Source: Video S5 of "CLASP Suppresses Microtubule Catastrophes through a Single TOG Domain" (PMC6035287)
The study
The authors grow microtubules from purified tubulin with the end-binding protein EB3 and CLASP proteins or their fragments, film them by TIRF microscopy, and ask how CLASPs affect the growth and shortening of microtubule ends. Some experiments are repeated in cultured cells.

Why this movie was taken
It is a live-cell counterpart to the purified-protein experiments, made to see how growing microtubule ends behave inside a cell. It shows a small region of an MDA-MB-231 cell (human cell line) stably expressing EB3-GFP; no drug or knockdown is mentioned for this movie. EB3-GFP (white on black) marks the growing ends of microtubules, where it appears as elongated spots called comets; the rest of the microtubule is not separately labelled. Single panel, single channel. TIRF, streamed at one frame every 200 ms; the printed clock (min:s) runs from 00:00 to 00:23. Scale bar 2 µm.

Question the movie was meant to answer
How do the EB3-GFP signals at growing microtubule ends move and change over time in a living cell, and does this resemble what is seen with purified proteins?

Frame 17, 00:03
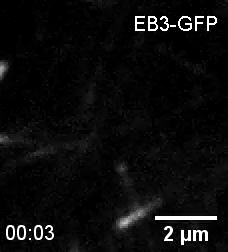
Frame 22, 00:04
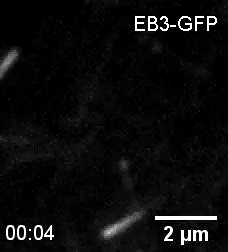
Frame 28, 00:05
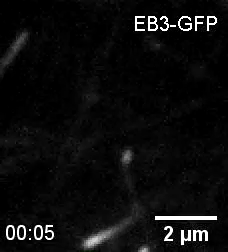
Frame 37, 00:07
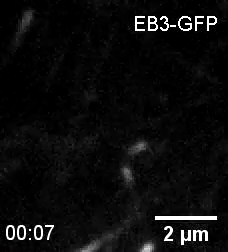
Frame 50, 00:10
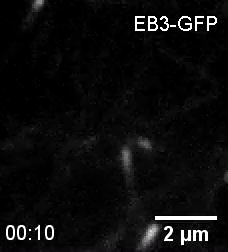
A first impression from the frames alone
The trailing EB3 site forms close to the place where the end had stalled earlier. Seen: in frames 1-14 the stalled EB3 spot sits almost still, then its tip grows away in frames 24-31. In frames 31-37 the second EB3 site appears on the streak behind it. By my reading of the contact sheets this is within about 0.2-0.3 µm of the frame 1-14 stall position, and it brightens in place before advancing. The notes measured its distance from the moving tip (about 0.8 µm) and did not compare it with the old stall point. Inference: part of the end may never have left the stall point. A few protofilaments could have escaped at frames 24-28 while the others stayed behind and restarted about 1-2 s later. That makes the pause the moment when the end became uneven, which is more specific than saying a lagging end appeared. A second microtubule blocked at the same spot by one obstacle would give the same coincidence.

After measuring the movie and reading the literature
Lagging microtubule part restarts behind the stall point
On one bent microtubule in a living cell, the second growth spot appears about a third of a micrometre behind the place where the tip had nearly paused, not on it; why it starts there cannot be told from this one event.

What cannot be tested comes first. There is one split microtubule, tubulin is not labelled, and no second live-cell event is available. So whether pauses create lagging ends, and when this end became uneven, stay open.

A growing microtubule can end in protofilaments of unequal length. If some lag and later resume, a second EB3 comet appears behind the first and catches up. The source paper calls this tip repair and shows this very microtubule in Figure 7H.

The events are real. The EB3 spot hardly moves in frames 4-9, creeps in frames 11-19, and grows away at 0.23 µm/s from about frame 20, earlier than the first reader thought. A rear site appears at frame 29, brightens at frames 33-34 and then advances. Drift is below 1 px and no frames are repeated.

The position is less exact than claimed. At birth the rear site lies 0.33 µm behind the earliest stall position and 0.44 µm behind the later one. The claimed 0.2-0.3 µm is met only in frames 33-36, when it is already moving. It is near the stall, but in all six comparisons behind it. If protofilaments had been left at the stall point on escape, they should restart there; that version loses ground, though 0.2 µm in the bright frames keeps it possible.

Was the end already uneven? A faint EB3 patch sits at the future rear site in 5 of 7 four-frame blocks before frame 29, exceeds the lattice behind by 5.9 grey levels, and is gone later. Against this, it exceeds the streak just ahead by only 2.2, the late lattice shows a similar front contrast of 1.4 in a shifted window, and ordinary lattice steps reach 4.6. The patch is suggestive, not secure. Shortening back before regrowth, residual EB3, or a second microtubule also remain possible.

Nor does one event show that rear sites favour pause points. The tip had moved so little that a rear site about 1 µm back, the commonest repair length in vitro, would land near the stall anyway. Of two traceable purified-protein events, one rear comet arose behind a slow zone and one where the leading end had passed at steady speed.

The general idea, growth perturbation followed by restart of stalled protofilaments, is stated in the source paper, drawn in Figure S7L and repeated by later work. Figure 7H already shows the rear track starting just behind the slow leading track. What is left is a measured offset in one microtubule. Low interest.

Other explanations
1. A second microtubule growing along the first, perhaps meeting one obstacle: about 15%. For: tubulin is unlabelled. Against: the rear comet starts on the streak, and the event ends in one strong comet. Not excluded. 2. The faint patch is old cap EB3 or lattice unevenness: about 50% for the patch alone. For: lattice steps up to 4.6 against 5.9, and a similar front contrast on the late lattice. Against: steady position for over 5 s and gone later. 3. Coincidence: the tip moved only about 0.6 µm between stall and rear birth, and repair lengths in vitro are most often about 1 µm, mean 1.6, so a rear site about 1 µm back must fall near the stall. Not excluded by one event. 4. Drift, repeated frames or saturation: not the cause.

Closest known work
Nearest: PMC6035287 (source; opened): same microtubule, same mechanism. Left as new: only the measured stall-to-rear offset in 1 event. PMC8713758 (opened): catching-up comet appears when some protofilaments stall while others elongate and the stalled ones regrow; split comets in 38-79% of growth perturbations in matching conditions. Differs: purified, with drugs, no stall-to-rear distance in the passages read. PMC10883673 (opened): split EB1 comets as lagging protofilaments; concerns summed intensity. PMC9948759 (opened): slow or perturbed ends have altered tip structure; no rear comets in the passages read. PMC7280784 (opened): CLASP stabilises ends with lagging protofilaments. Doodhi et al. 2016 not found and not opened; known through these papers.

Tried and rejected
Frame-by-frame fits of the patch before frame 29 found it in only 2 frames (22 and 25), so averaged profiles were used. Bootstrap with three strip widths and two windows kept the excess over the lattice behind, but a lattice-unevenness control and the late-lattice contrast weakened the claim of a distinct patch; its probability was lowered and my earlier view that the split clearly predates the escape was dropped. The in vitro movie did not replicate: 1 loose match, 1 mismatch, 1 untraceable. Literature searches returned only the known mechanism.

